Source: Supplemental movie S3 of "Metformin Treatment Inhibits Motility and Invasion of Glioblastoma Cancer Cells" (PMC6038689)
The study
The authors grow two human brain tumour cell lines, SF268 and U87, and test what the diabetes drug metformin does to their viability, movement on a flat surface, invasion and adhesion to collagen, and to PI3K/Akt signalling.

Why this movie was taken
It is the untreated control of the random motility assay in U87 cells; a companion movie shows U87 cells given 2.5 mM metformin for 24 h. Cells move freely in medium with serum, buffered with HEPES, overlaid with mineral oil and held at 37°C on a heating stage. Imaging is label-free transmitted light (it looks like phase contrast) with a 20x objective, in a single grey panel; no fluorescent marker is described. The methods give one image every 60 s or every 3 min for 2 h; which interval was used here is not stated, though 40 frames would fit 3 min. No clock or scale bar is visible in the frames supplied. In this assay individual cells were tracked in ImageJ to measure distance travelled.

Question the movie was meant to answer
How, and how far, do individual untreated U87 cells move on a flat surface during the recording?

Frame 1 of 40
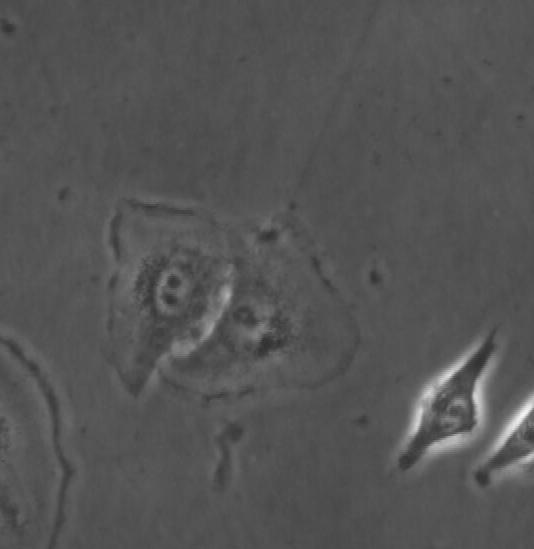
These are U87 human glioblastoma cells, crawling as individuals on a flat surface in serum. In cells of this kind, actin polymerisation, driven by Rac and Arp2/3 and promoted by PI3K signalling, pushes out a thin lamella. Integrin adhesions grip the surface and myosin II contraction pulls the body and tail forward. Serum supplies growth factors but no imposed gradient, so each cell must choose its own direction. This untreated recording sets the baseline of movement against which metformin will be judged.

The population starts in two mechanical states. Two cells in the middle, and a third cut off by the field edge, are broadly spread and so thin that they barely contrast with the background. Dark segments along their margins are probably ruffles or thickened edges where actin is active. The central pair touch or overlap along a bright, thicker curved border. One has a nucleus with two clear nucleoli and draws down to a pointed corner, possibly a tail; granular organelles cluster beside both nuclei.

The two neighbouring spindle cells are narrower and thicker, hence their bright phase halos, with tapered processes and small blunt tips. They are polarised along one axis, but a single frame cannot show which end leads, or whether any cell is moving.

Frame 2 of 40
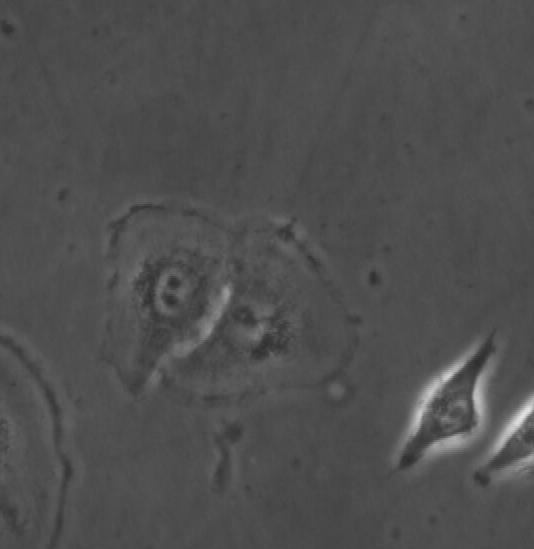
The two spread cells are remodelling their edges without yet going anywhere: both nuclei and their organelle clusters hold position while the margins change within a single interval. In the left cell the angular upper corner has been cut back into a rounded arc, and the dark edge segments have shifted along it. In its neighbour, the dark spot near the upper margin now lies farther outward and is joined to a dark edge strip, while segments along the lower margin have faded or shifted.

This turnover supports reading the dark segments as ruffles, probably actin-rich folds that form and collapse where the lamella fails to stick firmly. The dark spot could instead be a particle carried on the membrane.

The thick border between the cells has become smoother and narrower, perhaps because tension or overlap changed there. The spindle cells have barely moved, so neither has revealed a leading end.

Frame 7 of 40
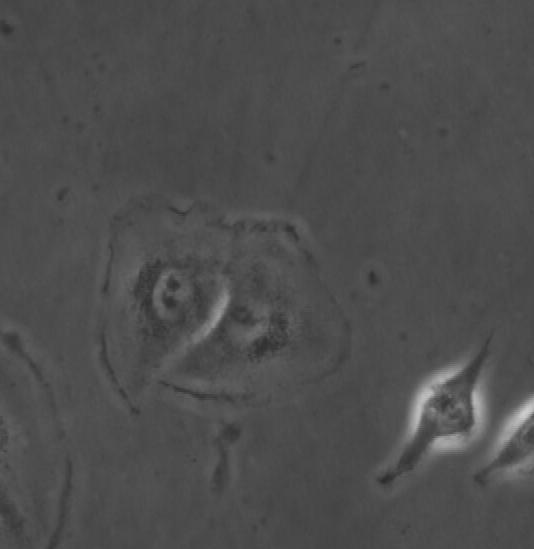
The complete spindle cell has begun to polarise visibly: its process facing the spread pair steadily lengthens and ends in a small blunt tip, while the opposite tip stays in place as its shaft thins. The nucleus hardly moves and the body becomes more compact with a brighter halo, so cytoplasm is probably being drawn between a protruding end and an anchored one. The growing end is the likely front, pushed by actin and perhaps microtubules, but extension is not yet translocation. Its neighbour's visible tip stays put.

The spread cells still cycle their edges around stationary nuclei. Ruffles now line the right cell's upper margin, and the earlier dark spot has merged into this activity, which weakens the particle explanation. The same cell meanwhile draws its smooth margin facing the spindle cells slowly inward, by about a seventh of a nuclear length, so it is losing ground on that flank. The left cell's pointed corner, which I called a possible tail, has instead flattened as a lamella edge moved outward around it, so it may be a protrusive site. The shared bright border has thinned and faded at that end, suggesting local flattening.

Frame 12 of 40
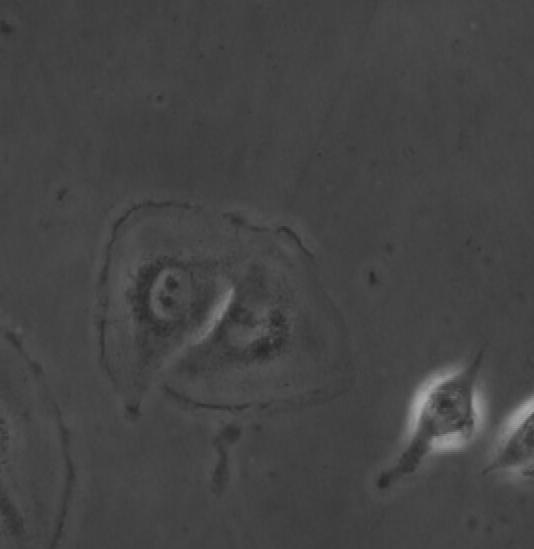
The complete spindle cell has stopped extending and begun to shorten from behind: its tip facing the spread pair holds its ground while the opposite tip draws in and that process becomes finer. The nucleus shifts hardly at all. This fits a gripping front and a weakening rear adhesion, with myosin II probably pulling the tail in, and it strengthens the earlier front-rear assignment, although the body has yet to follow. The neighbour's blunt tip has narrowed to a point and pulled back slightly, perhaps as its local adhesion shrank.

In the spread pair, the right cell's lower ruffle broke up and then re-formed slightly farther out, so protrusion there proceeds by cycles with a small net gain. The left cell's upper notch has smoothed into a continuous dark rim. Its lower corner has narrowed again to a dark knob, so my protrusive reading was premature; it may be a persistent adhesion. The shared border has straightened, suggesting altered tension or overlap, while both nuclei stay nearly fixed.

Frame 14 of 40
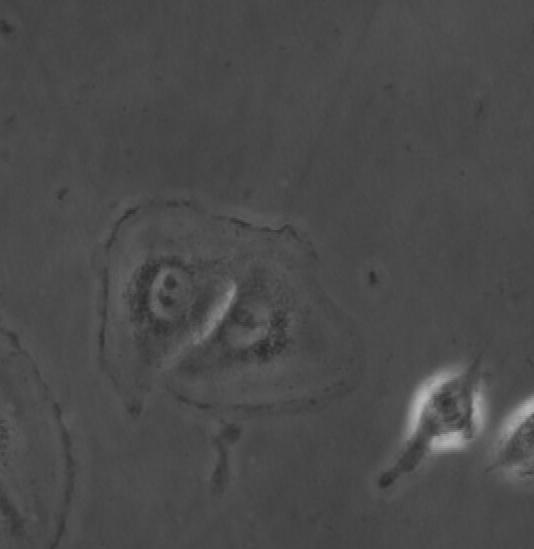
The right spread cell reverses its earlier slow withdrawal and pushes its thin lamella outward on the side facing the spindle cells, in small steps over both intervals, while its nucleus and organelle cluster stay put. Actin polymerisation is probably driving this quiet, flat advance, with new adhesions holding the gain. Its upper shoulder gains nothing: the long dark ruffle shrinks to a short hook within one interval, then partly rebuilds as a jagged ridge, so that fold has probably collapsed and begun to form again in place. Its lower ruffle sharpens, then breaks up and turns diffuse. The most visible ruffles therefore do not mark where this cell is gaining ground.

The left cell's smooth upper rim has also fragmented, so its continuity was brief. Its corner knob persists, which favours a stable adhesion.

The complete spindle cell has paused: its nucleus and both ends are almost where they were, with the rear process only fainter, partly perhaps from a slight focus change. Rear retraction is thus intermittent, and no cell has yet clearly translocated.

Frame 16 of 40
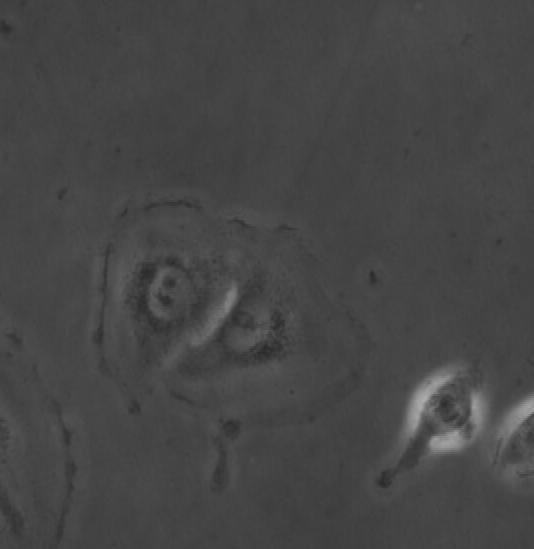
The complete spindle cell resumes pulling in its rear, ending the pause I described. Its fine process facing away from the spread pair thins over the first interval, then shortens to a faint stub in the second. The opposite tip stays in place and the nucleus hardly shifts. A rear adhesion has probably let go, with myosin II taking up the slack, though some of the fading could be process thinning. In the neighbouring spindle cell, the pointed tip gives way within one interval to a blunter edge with a narrow dark ridge, so this end may be switching from tapered to lamellar.

The right spread cell now gains ground along its lower margin too: the edge jumps outward in the first interval, reaches a small dark body, probably debris or a cell remnant, and then turns diffuse. On its upper shoulder the ruffle rebuilds and collapses again, so that cycle brings no clear gain. Both nuclei in the spread pair stay put, so this cell is enlarging its lamella rather than travelling.

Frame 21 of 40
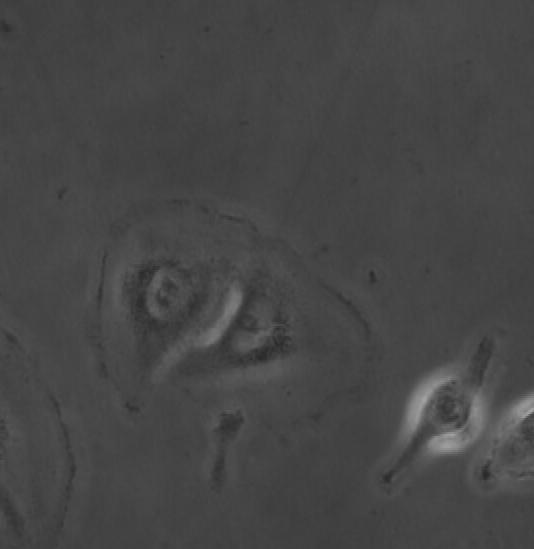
The complete spindle cell reverses its behaviour: the end I had called the rear, almost withdrawn at the last note, grows out again as a thick, blunt process, lengthening at nearly every step. The opposite process thins while its narrowing tip barely slips, and the nucleus hardly moves. Actin assembly, perhaps with microtubule support, has probably restarted at the old rear while the other end loses cytoplasm. My front-rear assignment was therefore premature; this cell seems to alternate between two ends, which costs effort without displacement. Its neighbour's blunt end also pushes out late in the interval and forms a dark knob, possibly a new adhesion or thickened edge.

The right spread cell starts to polarise. Its upper shoulder, where ruffles kept collapsing, now draws in by roughly a fifth of a nuclear length, while the margin facing the spindle cells advances by a similar amount and carries a lengthening dark fold on its upper flank; only the lowest edge breaks into fragments. Around the nucleus the cell thickens: the border with its neighbour broadens and a new bright halo lines the opposite side of the body. Myosin-driven contraction of the shoulder and body behind an advancing lamella would fit, but no marker reports it. Both nuclei move little.

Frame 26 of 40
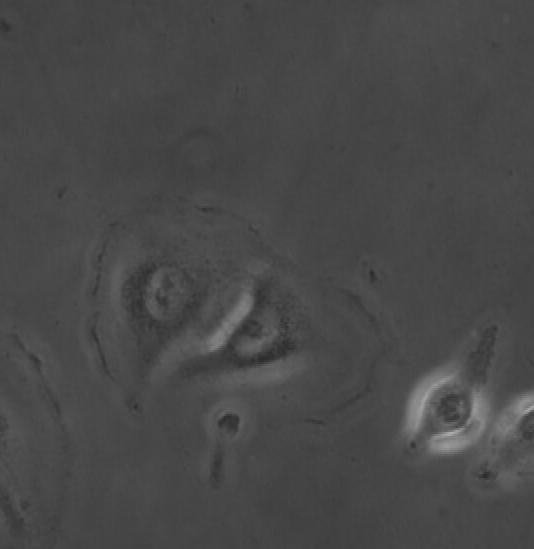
The complete spindle cell finishes reversing its polarity: the process facing the spread pair, which I last described as thin but still attached, lets go. Its tip slips slowly, recoils fast over the next two intervals, then creeps in until only a dark knob sits beside the body, while the process at the opposite end broadens and lengthens slightly. Gradual loss of adhesion, then release and myosin II contraction, would probably give this slow-fast-slow recoil. The nucleus still hardly moves, so the cell has swapped ends without travelling.

The right spread cell's body now begins to follow its front. Its margin facing the spindle cells keeps bowing outward, and scattered lower fragments join into a continuous rim before breaking up again, while the upper shoulder withdraws further. The nucleus shifts about a seventh of a nuclear length toward the advancing side. The bright border turns and moves the same way, so it behaves like this cell's own thick trailing flank, at least in part.

The dark body below it rounds up sharply and gains a halo, favouring a contractile cell remnant over inert debris.

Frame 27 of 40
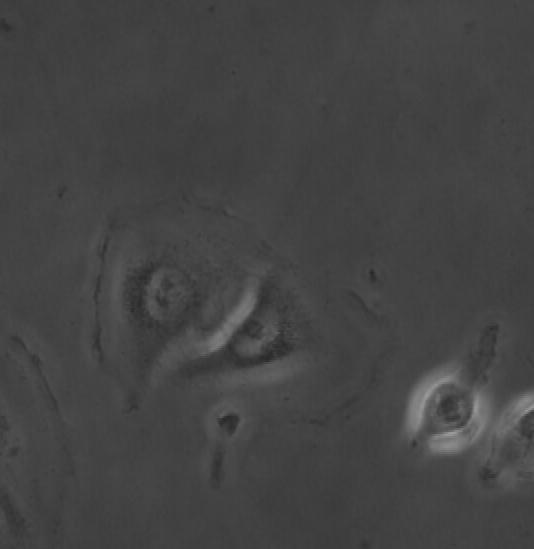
The spread pair mostly rearranges its edges over this single interval. The left cell straightens its outer flank: two dark arcs that met at a notch become one nearly continuous rim, while the fold on its upper margin breaks up. Local retraction of the lower arc, with membrane tension evening out the edge, would explain this, and earlier rims like it were short-lived.

The right cell's ruffles weaken along the margin facing the spindle cells and below, without a clear advance or withdrawal, although slightly lower contrast across the field may exaggerate the fading. The shared border lengthens and curves again, so its last straightening was temporary. The right nucleus keeps the ground it gained and adds almost nothing, so the slow body movement is not visible from one frame to the next.

The complete spindle cell holds its new polarity, its broad process in place and the opposite knob smaller. The dark body turns angular again, so its rounding was not sustained and its identity stays open.

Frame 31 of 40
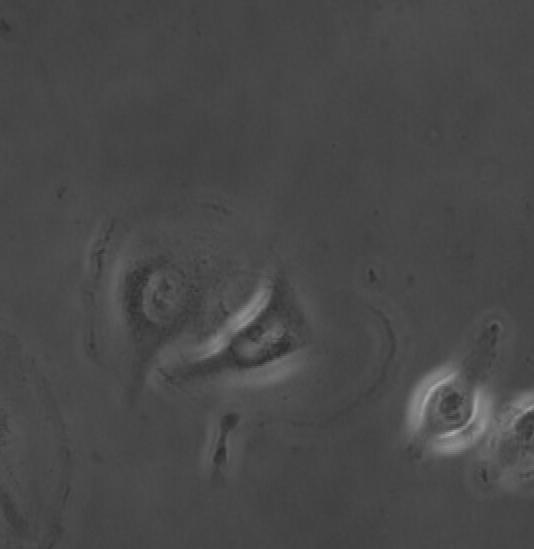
The right spread cell gathers its patchy edge into one broad, fan-shaped front facing the spindle cells. The separate folds connect step by step into a smooth arc that gains roughly a seventh of a nuclear length and then slows, probably because actin assembly and adhesion are now better coordinated along the margin. Behind it the body compacts: granular cytoplasm is drawn into a wedge around the nucleus, and the halo on its lower side brightens. The upper part of the shared border keeps turning and shifting toward the front, and the nucleus creeps the same way. That makes this cell the most clearly polarised of the group. Contraction of the rear is the likely cause, though a change in overlap with its neighbour could also move the border.

The left cell breaks up its straight outer rim, and the lower part moves slightly outward, undoing the smoothing seen before. Its long-lived corner knob disappears, leaving a tapered corner, so that suspected adhesion was probably persistent rather than permanent; a focus change may contribute.

The complete spindle cell keeps its broad process, with no body displacement. The dark body elongates into a beaded strand, which leaves its identity unresolved.

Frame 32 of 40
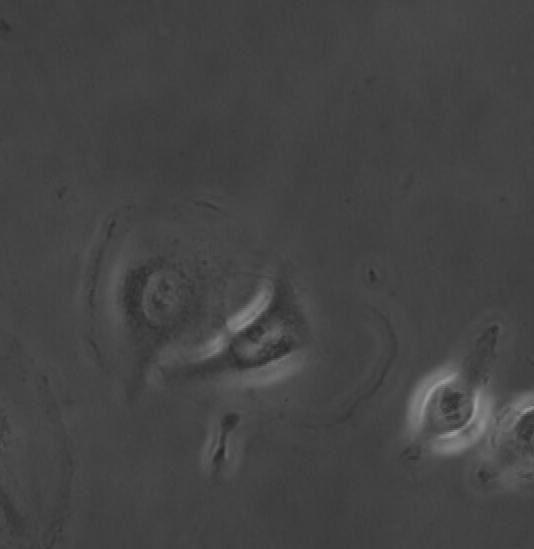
The right spread cell keeps its fan-shaped front and adds at most a sliver of ground: the arc facing the spindle cells bows very slightly outward, while its lower flank turns from smooth to wavy. Actin assembly and adhesion are probably uneven along the margin, so parts of the edge advance or fold separately. The nucleus stays put, so in this interval the cell is polarised without travelling. The shared border now shows a clearer pinch beside that nucleus, perhaps a local change in overlap or thickness.

The left cell joins its broken outer rim into a nearly continuous line again and sharpens its upper fold, another turn of the same edge cycle.

The complete spindle cell changes at both ends while its body holds still. The long process keeps its length and its dark terminal knob, but the halo around that knob weakens as the tip narrows. The remnant knob facing the spread pair opens into a small, faint fan. That could be renewed protrusion at the withdrawn end, but one interval cannot establish another reversal.

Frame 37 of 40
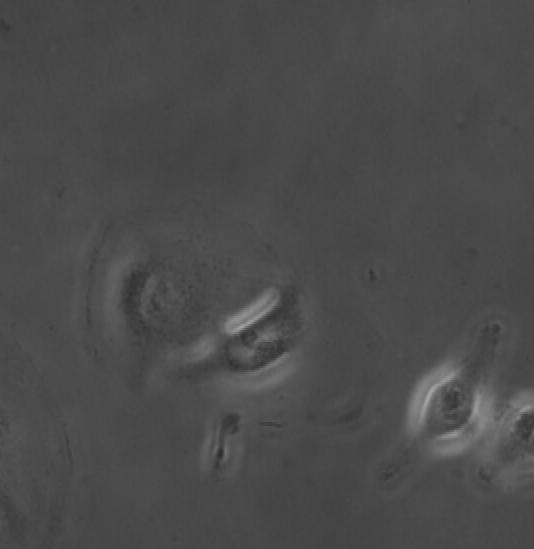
The complete spindle cell confirms the renewed protrusion I hesitated over: the small fan facing the spread pair advances step by step into a distinct process with a granular tip. This time the opposite process does not pay for it. It stays extended and its tip becomes blunt and knobbed again, so the cell is now bipolar rather than simply reversed. Actin assembly and adhesion are probably active at both ends, and the opposing pulls may balance, which would explain why the nucleus still goes nowhere.

The right spread cell loses its coordinated front. The smooth arc breaks up from its upper part, leaving a short, straight fold that then fades, while a new dark fold appears at the lower margin near the dark body. Its clear polarity was therefore transient. Lower contrast may hide a thin edge, so retraction is unproven. The body nevertheless keeps moving: the shared border straightens above its pinch, turns further and shifts away from the left cell, and the nucleus moves about an eighth of a nuclear length, now more toward the lower margin. The rear can thus still be pulling in after the front has lost its order. The left nucleus creeps slightly the other way across the border.

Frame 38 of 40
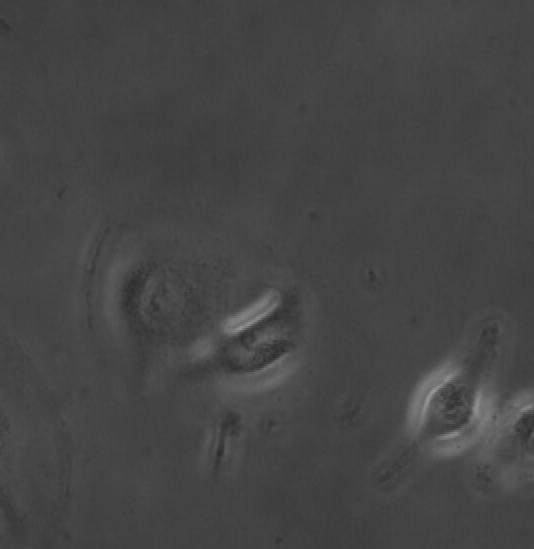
The complete spindle cell keeps investing in the process facing the spread pair. In this one interval its tip moves slightly farther out, and the faint shaft behind it fills into a continuous granular band, so cytoplasm and perhaps organelles are probably following the actin-driven tip along microtubules. The opposite process stays extended and blunt, but its dark terminal knob splits into two smaller patches and its bright rim dims, which could mean a rearranged or weakening adhesion there; it is not a retraction. With both ends still out, the nucleus holds its place, consistent with the balanced pull I suggested.

The right spread cell lets its newest lower fold go: the sharp line near the dark body collapses to a diffuse spot, and the faint fold facing the spindle cells also disperses. These were probably ruffles that failed to become stable protrusions, although contrast is slightly lower. The left cell's outer rim sharpens again in place, another edge cycle without advance.

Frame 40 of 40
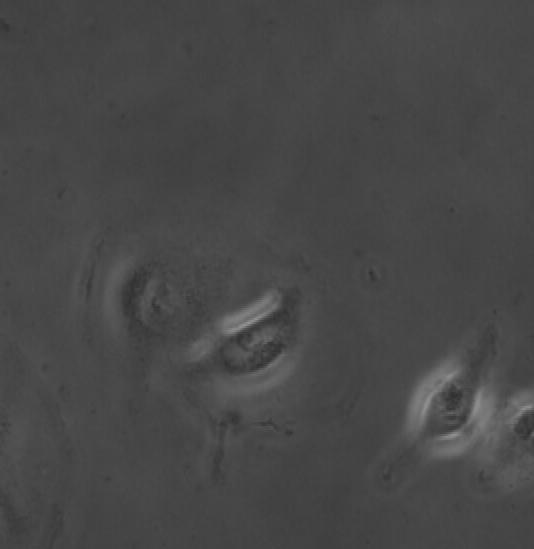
The right spread cell rebuilds the lower folds it had just let go. First a curved fold appears on one side of the dark body and a faint line on the other; then the curved one fades while the line darkens into a jagged fold ending in a knob. The margin seems to meet the dark body from both sides, so it may be caught on that body or stuck to it, with actin ruffling beside the snag. The left cell's rim breaks up again.

The complete spindle cell keeps both processes out, but they pale, and the one facing away from the spread pair narrows toward its tip. Thinning or weakening adhesion would fit, though focus may contribute.

The three complete cells end with different outcomes. The spindle cell's nucleus is back where it began, because its protrusions opposed or replaced one another. The right spread cell's nucleus ends about 0.4 of a nuclear length from its start and the left one's about 0.3, partly away from each other. These untreated cells kept their edges busy, and the spread pair converted some of that work into slow travel. Three cells cannot define the population's motility.

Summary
U87 cells crawl by pushing out actin-driven edges, gripping the surface through integrins and hauling the body forward with myosin II. That is known from other work, as only shapes are visible here. Over 40 frames (probably about 2 h at 3 min, since the companion SF268 control has 121 frames, as expected for 2 h at 60 s), edges worked continuously and bodies followed slowly or not at all.

The spindle cell extended toward the spread pair (frame 7), withdrew its opposite process (frames 12-16), then regrew that process (frame 21) and let go of the first (frame 26). From about frame 28 it slowly rebuilt the released end, clearly by frame 37, and finished with both processes out, perhaps in balanced tension. Its nucleus went nowhere.

The right spread cell first drew in its margin facing the spindle cells, then from about frame 13 pushed it out by nearly one nuclear length, until about frame 34. From frame 16 its upper shoulder withdrew and its body compacted, turned and crept toward the advancing side. Its smooth fan (frame 31) was lost by frame 37. The left cell repeatedly broke and re-formed its rim, yet that outer flank gained almost half a nuclear length overall. Opposed protrusions stalled the spindle cell; sustained ones moved the spread pair a little.

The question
The movie answers partly. It shows how these cells behave: spread cells cycle ruffles while a lamella slowly advances and the body follows, and the spindle cell alternates between two ends, then holds both (frames 7-40, especially 12, 26 and 40). As for how far, between frames 1 and 40 the nuclei moved about 0.4 (right spread cell), 0.3 (left spread cell) and less than 0.1 (spindle cell) of a nuclear length, against fixed debris that stayed put. Without a scale bar I cannot give micrometres or a speed, and small back-and-forth movements lengthen a tracked path, most of all in the spindle cell. Three complete cells cannot represent the population. In the companion metformin movie two spindle cells also show almost no net travel, so these few cells alone cannot show a drug effect.

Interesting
1. The spindle cell's ends trade places (frames 12-26), then coexist (frame 40). They may compete for actin or membrane, with tension coupling them. The switching is clear, the mechanism a guess. Tests: Rac and RhoA sensors, or laser-cutting one process.

2. Cell bodies apparently thicken. The spindle body rounds, and the right spread cell gains a bright halo on the far side of its nucleus (from about frame 19) while its border with the left cell turns by roughly 30 degrees and moves with its body. That bright "shared border" may therefore be largely the right cell's thickened trailing flank, not a junction. Contractility, light stress or slow cooling could cause this. My confidence is moderate: one fixed debris grain stays sharp, but the other grain and the left cell's nucleoli fade, so focus drift may contribute. Tests: confocal height maps, reduced illumination, blebbistatin.

3. The spread pair advance their outer margins away from each other, and their nuclei end about a third of a nuclear length farther apart, although both also drift in one common direction. This may be contact inhibition of locomotion. In migrating neural crest cells, contact lowers Rac1 activity at the junction and protrusions form at the free edge (PMC4552721). My confidence is low, with one pair and possible overlap. Tests: compare many pairs with isolated cells, label membranes separately, or block N-cadherin.

